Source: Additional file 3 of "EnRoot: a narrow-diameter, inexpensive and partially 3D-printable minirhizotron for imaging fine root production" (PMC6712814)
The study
The authors build a narrow, waterproof minirhizotron (a clear tube left buried in soil, into which a camera is lowered to view roots against the wall) and test it in laboratory pots and in tropical mangrove forest.

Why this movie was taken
It is part of the field test. Clear acrylic tubes (32 mm outer diameter, 1.2 m long) were installed vertically to 1 m depth in mangrove sites in the Can Gio Biosphere Reserve, Vietnam; the text links this video to tubes about 4 months after installation. An endoscope camera with built-in LEDs looks at the soil through an angled mirror and the tube wall. The module can be rotated and moved up and down. Images are natural colour with no stain or marker; single panel. The mangrove species, depth, frame interval and scale are not stated, and no clock or scale bar is visible in the two frames supplied. It is unsure whether the film is a live recording with the camera moving along one tube or a time series; the caption says only "mangrove roots development".

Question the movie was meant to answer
What can be seen in the soil against the tube wall at a mangrove field site, and how clearly?

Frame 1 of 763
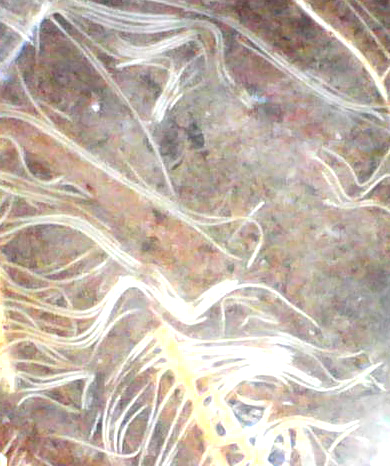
The movie looks into the fine-root system of a mangrove, the branching organs that take up water and nutrients and anchor the tree in waterlogged, salty sediment. Thicker axes extend through the soil and bear ranks of slender laterals, which supply most of the absorbing surface. Mangrove roots generally carry oxygen inward through aerenchyma, gas-filled tissue that lets them respire where the mud has little oxygen; some of it can leak out and oxidise iron nearby. The buried tube tests whether this hidden system can be seen in place, about four months after installation.

Here the roots have colonised the tube–soil interface densely. One stout parent axis bears closely spaced laterals on both sides, like a comb, while another at the edge sends out a similar series. Their pale, smooth look suggests young, little-suberised tissue, though bright LED light exaggerates whiteness. Neighbouring laterals run in bundles and share the same bends, so they probably met the same obstacle or followed the same gap; the wall itself likely steers them too. Rusty and grey mottling in the soil fits patchy iron oxidation, but does not prove oxygen leakage from roots. The broad brownish band between bundles could be an older root or just soil. Growth cannot be judged from one frame.

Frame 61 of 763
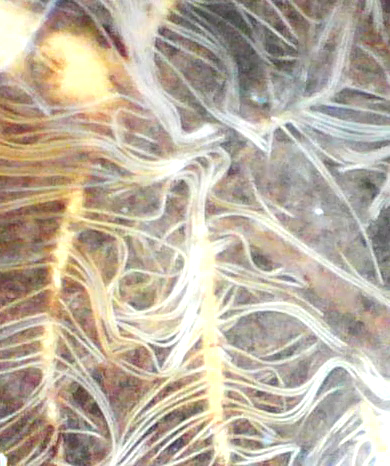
The root system itself does not visibly grow here; the view moves along the tube in steps, and the roots shared by both frames keep their branching, bends and lengths while shifting together. Roots smear only while the view slides and are crisp when it rests, so this stretch is a live survey of one standing root system, not a growth series.

The axis previously cut off at the edge now proves to bear laterals on both sides, and a roughly parallel neighbour repeats the pattern. This repeated architecture gives each axis a large absorbing surface in a thin layer of mud. Between the two axes, their laterals overlap and curl, so neighbouring roots explore the same soil and may compete for nutrients, or belong to one tree.

Beyond these axes the slide brings in the rounded, dark-rimmed end of something much thicker and paler, probably a root of lower branching order; laterals pass close beside it. At the upper end of the central axis, many laterals turn sharply together, again suggesting shared deflection by the wall or a soil gap. Several laterals follow the edge of the brown band, which makes a solid object or channel more plausible, but its identity remains open.

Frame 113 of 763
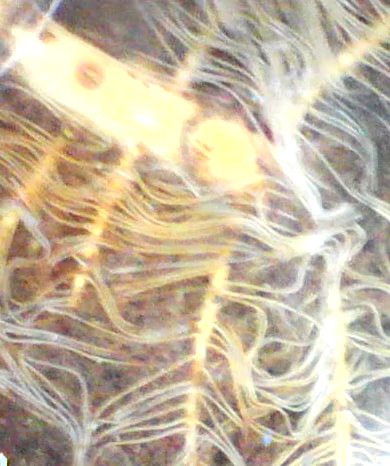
The network now shows its likely source: a much thicker root, from whose flank at least one lateral-bearing axis appears to arise, with others lining up on both sides. This suggests at least three orders of branching, in which the thick root would anchor and conduct while the axes spread the fine absorbing laterals through the mud. The same roots keep their shapes as the view holds still and then shifts, so no growth is visible.

A round, dark-rimmed disc on the thick root could be a lenticel (a gas-exchange pore), the scar of a lost lateral or an emerging lateral. Its rounded end, set off by a dark groove, could be a tip, a damaged end or a stub pointing at the viewer; overexposure hides the surface detail needed to decide. The brown band noted earlier lies roughly in line with this root, so it may be a buried continuation or an old root channel.

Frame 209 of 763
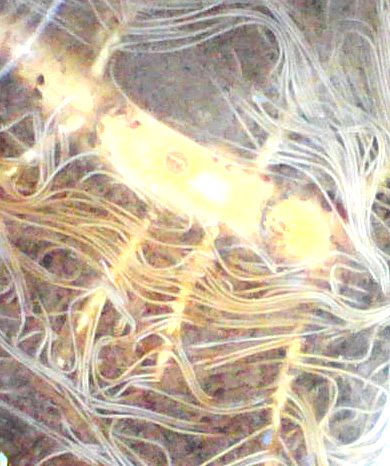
The thick root proves longer than it looked: beyond a second dark, ragged groove, a duller stretch carries on along the same line, so the bright part is probably a middle section pressed against the tube rather than a whole root. With similar breaks at both ends, the earlier idea of a root tip at the rounded end loses ground. The outer tissue may have cracked or sloughed around the root, perhaps as it thickened or scraped the wall, though soil covering part of it could look similar.

Lateral-bearing axes line both flanks, including one newly seen beside the second groove, supporting the thick root as their shared source. Their fine laterals sweep in bundles around a nearly bare soil patch, possibly because it is dense or because the roots have left the wall there. The disc keeps its place on the root and remains unidentified. The same bends persist as the view shifts, so no growth is visible.

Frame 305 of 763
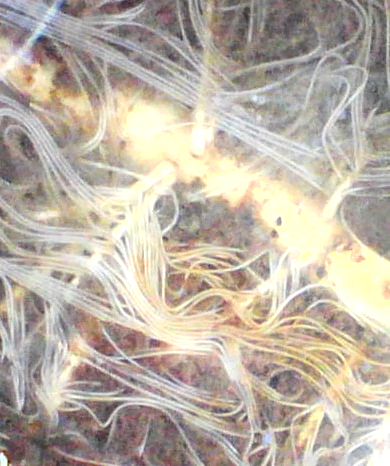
The thick root continues well beyond the second groove and keeps bearing lateral-carrying axes, which fits a long conducting root supplying a whole series of absorbing branches. Two stout axes meet it almost opposite each other; their blunt bases probably mark where they emerge, though they could simply lie across it. Fine laterals now pass in front of the thick root, so this duller stretch probably lies deeper behind the wall under a film of soil. That makes cracked or sloughed tissue a less likely reason for its dullness, though it does not explain the groove itself.

Below one axis, a dense sheaf of laterals turns sharply and merges with laterals from other axes into one stream, so the shared path probably comes from the soil or wall rather than from any single parent. The tan tint travels with the same roots but weakens as they cross the view, and the soil beside them pales too, so part of it is lighting. Because those roots stay more tan than the nearby sheaf, local iron coating or older tissue probably adds to it. The roots keep their form while the view shifts and then holds; no growth is visible.

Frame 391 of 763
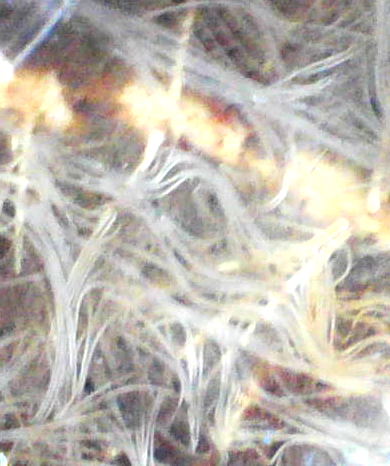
The thick root continues in the newly exposed stretch and still feeds paired side axes: one with a clean white base emerges below it, almost opposite another running upward, and a further axis hangs beneath the next pale patch. Repetition along the same root makes true branching more likely than axes merely lying across it. The curved sheaf seen earlier at the edge now traces back toward the white-based axis, whose laterals fan out just beyond its bare base and run into the neighbouring axis's territory.

The root itself breaks into pale patches separated by rusty-brown soil. It probably dips behind sediment there, though decay or a real break is possible. Rust bordering the root fits iron oxidised by leaked oxygen, but rusty soil elsewhere weakens that link. The new laterals are mostly greyish white, so the tan tint remains confined to certain roots.

No growth is visible as the view shifts; the final fuzziness is image blur, not root hairs.

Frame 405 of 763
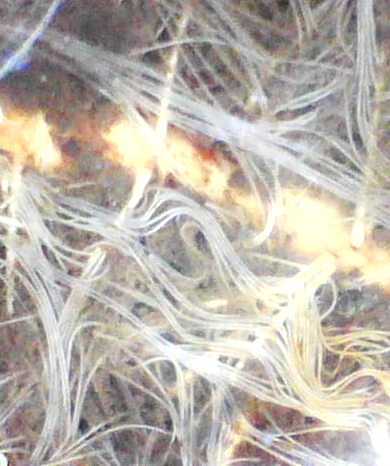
The root system holds its form again: branch points, bends and lateral lengths persist while the view slides, rests sharp and slides again, so no growth is visible. During the second slide the crossing laterals smear away and the white-based axis appears as one straight root running to the stub farther down. The movement runs along that axis's own direction, so smearing would join two pieces in line anyway. A single axis hidden by crossing laterals remains likely, because base and stub share one line when sharp, but the smear adds little proof. Laterals from the neighbouring axis also sweep across it, so the curved sheaf I traced to the white-based axis probably draws on both.

Above the thick root, the hazy band resolves into dozens of separate, nearly parallel laterals. Their outlines are smooth, without a visible fringe of root hairs. Absorption may therefore rest on the sheer number of fine laterals, though hairs could be below this resolution.

The thick root's pale patches stay ragged beside sharply seen laterals, so flaking outer tissue or clinging sediment is more likely than blur alone.

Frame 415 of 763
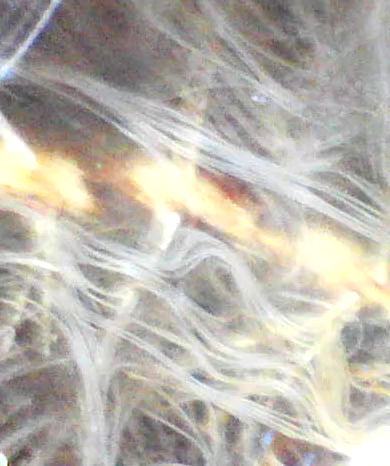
The root system does not visibly change: laterals, side axes and the curved sheaf shift together and keep their arrangement, so no growth is visible.

The movement brings in a short length of a stout white axis, which slopes onto the thick root from its upper flank. It reaches the root nearly opposite the axis hanging below the same pale patch. If it truly joins there, it repeats the paired branching seen farther along. In many plants laterals start beside the root's xylem poles and emerge in rows, which could produce such pairs, but this axis may simply cross the root.

The upward axis fades while the nearby band of laterals stays traceable. The band runs closer to the direction of movement, so motion blur probably explains this better than depth. The pale patches' softened edges therefore add nothing to the question of flaking tissue versus sediment.

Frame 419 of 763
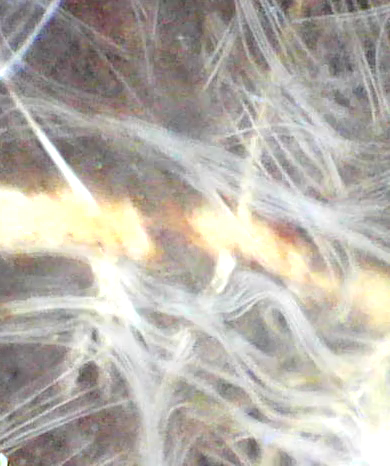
The root system keeps its arrangement as the view slides onward along the thick root into a newly exposed stretch, so no growth is visible. The stout white axis now shows as a long, straight, apparently unbranched root that widens toward the thick root; blur and overexposure hide whether it joins there. It does not line up neatly with the axis below, so two branches arising nearly opposite each other are more likely than one root crossing over. Its bare length, unlike the lateral-bearing axes nearby, may mean it is young and has not yet branched, or that its laterals point away from the wall.

The pale patch it meets is the ragged end of a longer, continuous pale stretch, so the interruptions probably come from local covering or surface loss rather than a root in fragments. The upward axis is distinct again and reaches the next patch opposite the white-based axis, supporting both paired branching and motion blur as the reason it had faded.

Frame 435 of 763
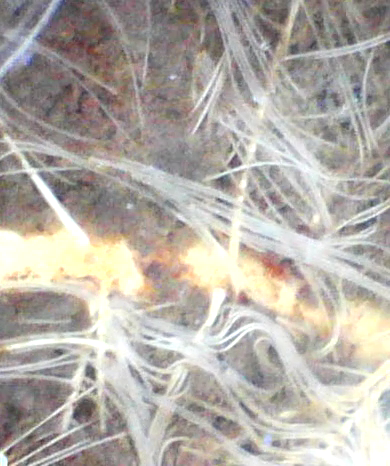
The root system stays unchanged as the view rests, slides a little and sharpens again, so no growth is visible. Sharper frames complicate the paired-branching idea. The stout white axis shows a distinct end just inside the thick root's upper edge. It is also whiter and broader there than farther away, so it could be a young, unbranched tip that has met the root rather than a branch leaving it; soil covering its far part could mimic that gradient. Fine laterals cross it farther out, but none clearly starts from it. The upward axis runs onto its pale patch, offset from the white-based axis, so it may simply cross.

The hanging axis is a clearer source: laterals radiate from it, and some turn along the thick root's underside, probably following a gap between root and mud. The thick root's rough margin and dark flecks persist in sharp frames, favouring real surface loss or clinging sediment over blur.

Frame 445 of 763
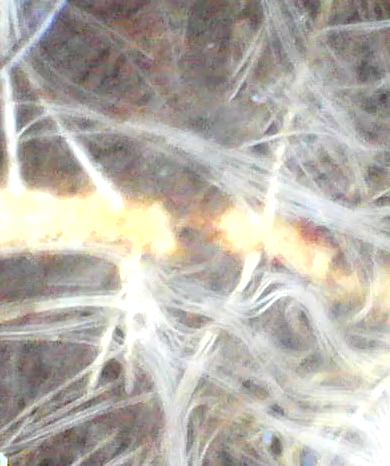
The root system keeps its form while the view rests sharp and then slides along the thick root, so no growth is visible. The slide brings in a second stout white axis beside the first. It too is straight, and it broadens into a flared foot on the thick root's upper flank; a fine curved strand already shows where it meets this axis above the foot. Two neighbours with the same form are more likely to be branches leaving a shared parent than two tips that happened to reach it, so my tip idea from the last note loses ground, though overexposure still hides both junctions.

As the fine laterals smear, the white-based axis again seems to run straight beneath them to the stub beyond. The movement again runs roughly along this axis, so this repeat is not independent support for a single overgrown root.

Below the hanging axis, two short, thicker roots end in the mud without reaching the neighbouring sheaf. They look knobbly, and fine strands leave or cross them close to their ends, so they resemble small lateral-bearing axes more than smooth young tips. They may turn away from the wall there; their unchanged length cannot decide this.

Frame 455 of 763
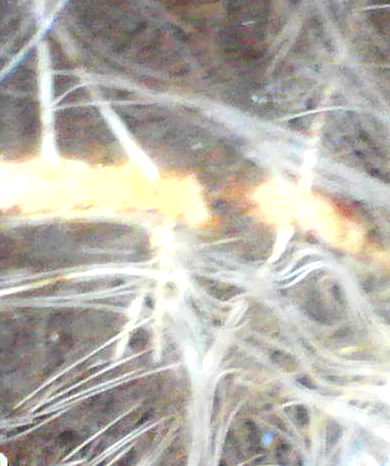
The root system keeps its arrangement as the view slides along the thick root, smearing only while it moves, so no growth is visible. The sharper moments show that the second stout white axis is a branching root. At least three fine laterals appear to start on one side of it, cross its slanting neighbour and feed into the band of parallel laterals above the thick root. That axis is therefore a likely source for part of the band, although laterals passing behind it could look similar.

Only its lowest stretch, above the flared foot, stays bare, as in the white-based axis. A lateral-free base may be common to these branches, leaving the base mainly to conduct while absorption begins farther out. The flare persists in sharp and smeared frames alike, supporting a branch base. The slanting axis stays narrower and tanner farther out even when sharp, so either a soil film or a real difference along the root remains possible.

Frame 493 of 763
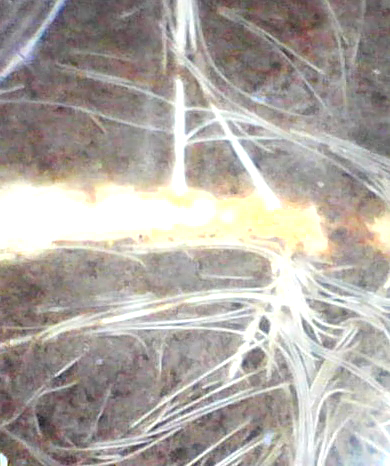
The root system keeps its branching and bends as the view slides farther along the thick root, so no growth is visible. Fine laterals now meet the upright white axis on both flanks. It may therefore repeat the two-sided pattern of the other axes and forage in opposite directions. The uppermost strands on the two sides line up closely, however, so they could be one or two roots crossing behind it.

Above a short brown gap, a pale root continues in line with this axis, so soil probably covers part of one root, though a blunt end beside a second root is possible. The slanting axis narrows toward the same place, where fine roots run down together and then fan into the parallel band. Part of that band thus probably comes from beyond the upright axis.

Below the thick root, laterals from the hanging axis thin out into sparsely rooted mud, perhaps the edge of its foraging zone at the wall. The thick root whitens along a stretch that was yellowish before; this follows the lighting, so its shade is a poor guide to tissue age.

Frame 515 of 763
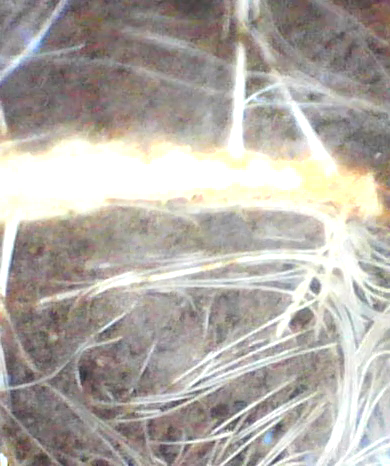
The root system shows no growth; the roots keep their bends and branching as the view slides along the thick root. The slide brings in another axis, which leaves the thick root's underside with the bare, white base seen on other branches, then turns tan where it meets several finer roots. A short white piece reaches the upper flank almost opposite, so the pairing may repeat, though too little of it shows to be sure.

This changes my last reading: the sparsely rooted mud is probably not the outer edge of foraging but a gap between two axes' zones. A forked fine root crossing it traces back toward the newly seen axis, while a bundle of the hanging axis's laterals approaches from the other side. The bundle thins strand by strand, and only one or two strands reach its tapered end, just short of the new axis. That end could be a true tip or the point where the laterals leave the wall.

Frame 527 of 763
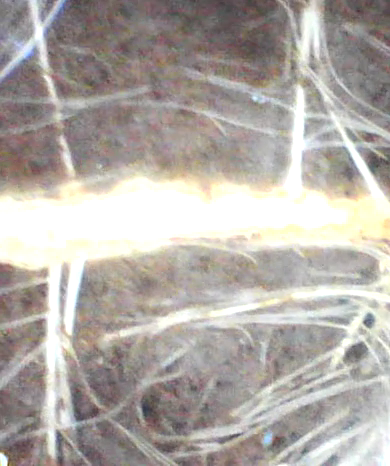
The root system shows no growth; its branching and bends persist as the view slides farther along the thick root. The axis introduced in my last note has a close partner: two bare, white bases leave the thick root's underside side by side, then run down together. The short white piece on the upper flank extends as a long, slim axis, reaching the thick root almost opposite them. Pairing is therefore too simple a description, and branches more likely emerge in local clusters, though brightness hides the actual attachments.

The newly seen partner appears to send laterals away from the sparsely rooted mud, while only a few fine roots cross toward it, supporting a gap between foraging zones. The forked root now traces past the first axis toward this partner, so its parent is less certain than I suggested. Brown breaks along the upper axis keep their places as it moves, favouring patchy soil cover or surface staining over uneven light.

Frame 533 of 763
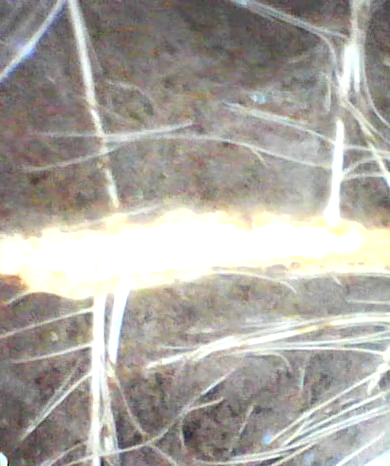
The root system shows no growth; its branch points and bends persist as the view slides farther along the thick root and the smear eases. The bundle from the hanging axis keeps its tapered end short of the paired axes. Its strands probably share one path through the mud and leave it, or end, at different distances.

The forked root now appears to cross both paired axes and continue beyond them, so neither is clearly its parent. One axis of the pair bears several separate laterals on its outer side. The other stays bare to a tan spot, where finer roots spread out, which could be branching or soil hiding its continuation.

The thick root's lower edge steps inward just beyond this pair. It may be swollen where branches cluster, but soil covering its edge is equally possible.

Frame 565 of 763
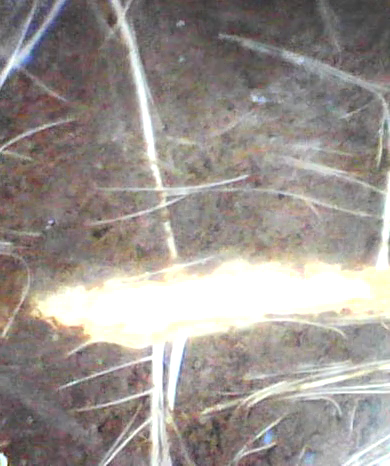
The root system shows no growth; its bends and lateral lengths persist as the view slides to a ragged, rust-edged end of the thick root's visible part, then nearly holds. The inward step I took for possible swelling now looks like the start of this taper. A growing tip is unlikely: tips are usually smooth, with laterals set well back, whereas the paired axes meet this root close to its end. It probably dips behind sediment, as at earlier ragged breaks, although no continuation shows in line here. A break or decay is also possible. In Arabidopsis, cut roots start new laterals near the cut end (PMC5921505), so damage during tube installation could explain the cluster, but that is a guess.

Two laterals from the outer axis of the pair now show their full visible length, thinning out in the mud without visible branches. The upper axis stays whole farther out, where a second root joins or crosses it.

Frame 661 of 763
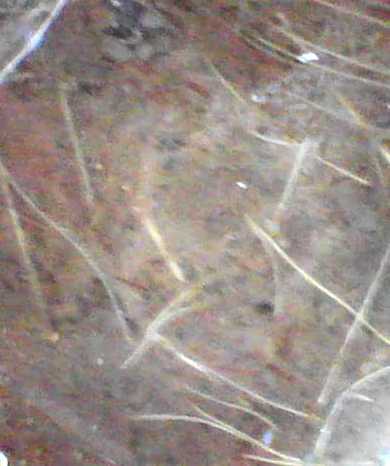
The root system shows no visible growth; roots traceable through the slide keep their bends and branch points, and the view passes beyond the thick root into much more thinly rooted mud. Rooting along the wall is therefore patchy, with most absorbing laterals near the thick root's branch clusters.

On the way, the upper axis shows a fork whose curved base suggests a real branch. The fork opens away from the thick root, as expected if the axis grew outward from it. The smaller root I said might join this axis sticks out on both sides, so it more likely crosses. Past the fork the axis turns tan and dim, probably dipping behind soil.

In the sparse mud, many single roots appear as isolated pieces with no visible parent. They may touch the wall only briefly, though some ends could be tips. One long root and a shorter one do converge on a single point and may fork there from one root. Reddish soil persists here with few roots, further weakening a simple link between rust and oxygen leaking from living roots. The slide ran above the thick root's line, leaving its possible continuation untested.

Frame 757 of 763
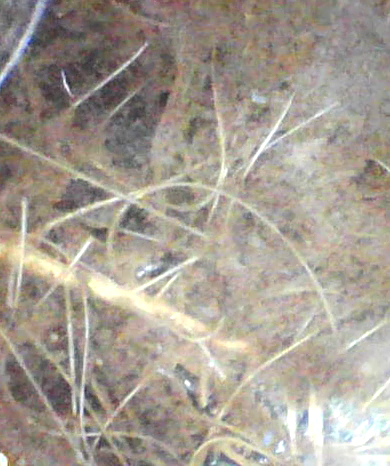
The root system shows no growth; roots traceable through the slide keep their shapes as the view leaves the thinly rooted mud, enters another dense patch and then nearly holds. This patch also surrounds a thicker root, tan and mottled, which tapers out of sight. Two slender roots run down from its lower edge, probably as laterals, while at least one short, straight root crosses it. Its link to the earlier thick root is untested.

On the way, a second pair of single roots in the sparse mud converges on one point and may fork there, and another root bears a short curved side root. Branching therefore continues where rooting is thin.

Several roots span dark, recessed hollows, one with glossy surfaces that move with the soil, suggesting wet gaps rather than fixed reflections. Crab burrows or decayed root channels could offer easy passage and carry air or water, but gaps left by tube installation are equally possible. Long, smooth arches nearby suggest growth along the wall or through loose space, with little obstruction.

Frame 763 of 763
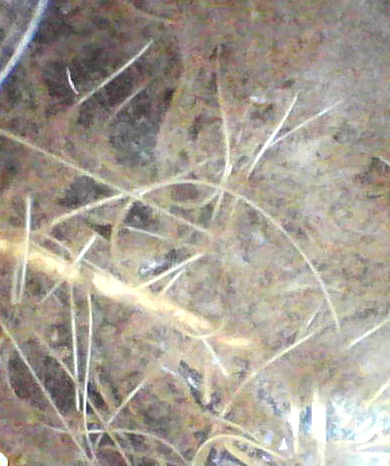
The root system shows no growth at the end of the movie: the arching root, the crossing roots and the slender roots below the thicker one keep their shapes and shift slightly together. Across the movie, the evidence is for the architecture of a standing system, and its rate of development remains unmeasured.

I was too confident that both slender roots below the thicker root are its laterals. The bright part of one begins just below its edge, in line with a brown strip that interrupts the pale surface. That root may instead cross over it as a duller strand, although a soil-covered lateral base would look similar.

The glints in the hollow stay in place among the roots, but their shape changes with the slight shift, as expected from a wet, uneven surface. That supports a moist gap, which would ease root passage, but not whether burrowing, root decay or tube installation made it.

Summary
Mangrove fine roots explore the mud through a branching hierarchy. A thick root, which probably conducts and anchors, appears to bear stout side axes, and these carry the slender laterals that supply most of the absorbing surface. Frames 1–61 show comb-like axes with laterals on both sides. The rounded end of a thick root, their likely source, is in view by frame 61; its length opens up by frame 113 and is followed onward, with interruptions, to a ragged visible end at frame 565. Along it, side axes meet both flanks, often with bare bases (frames 391–527), while laterals from neighbouring axes overlap and share paths. Rooting becomes sparse by frame 661, then a second, thinner patch surrounds a tan, tapering root at frames 757–763.

Throughout, roots that could be traced kept their bends, branch points and lengths, and shifted together as the view slid along. Roots smear during slides and sharpen in the holds between them, as expected of a live sweep along the tube wall. The system was therefore surveyed, not seen developing. Because the frame interval is unknown, frame numbers are the only times available.

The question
The movie answers the question partly. Root architecture is clear: individual laterals, two-sided branching and bundles (frames 1 and 61), side axes along a thick root (391, 445, 527), and the contrast between dense and sparse rooting (661, 763). Rusty mottling and probably wet hollows are also visible.

Much remains unclear. Overexposure hides attachments and surface detail on the thick root (445, 527), soil films interrupt roots, and fine laterals smear whenever the view moves. Yellow tint weakens as the same roots cross the view, so colour is a poor guide to root age or coating. Many ends could be tips or places where roots leave the wall. Root hairs, species, living state and true diameters cannot be established. Despite the caption, root development is not shown; that needs repeat visits to the same position.

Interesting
1. Side axes cluster along the thick root, including a close pair near its ragged end (527–565). This could reflect internal patterning or sprouting after installation damage; in Arabidopsis, cut roots start laterals near the cut end (PMC5921505). Clustering is moderately certain, its cause a guess. Excavate and section the junctions, and compare cut with uncut roots.

2. Laterals from different axes turn together and merge into streams (1, 305, 391). They may follow soil gaps, or the wall may guide them. The shared paths are clear; the cause is uncertain. X-ray CT of intact cores, with and without a tube, would separate these.

3. Rusty soil persists where roots are few (661), and roots span probably moist hollows (757–763). Iron oxidation may therefore owe more to burrows, old root channels or tube-made gaps than to oxygen leaking from living roots. In Malaysian mangrove mudflats, fiddler crab burrows extended the oxidised surface layer, but only to about 4 cm (PMC4810164), and the depth here is unknown. Confidence is low, since colour alone does not identify iron. Oxygen microsensors or planar optodes, with iron mapping and burrow casts, could test it.

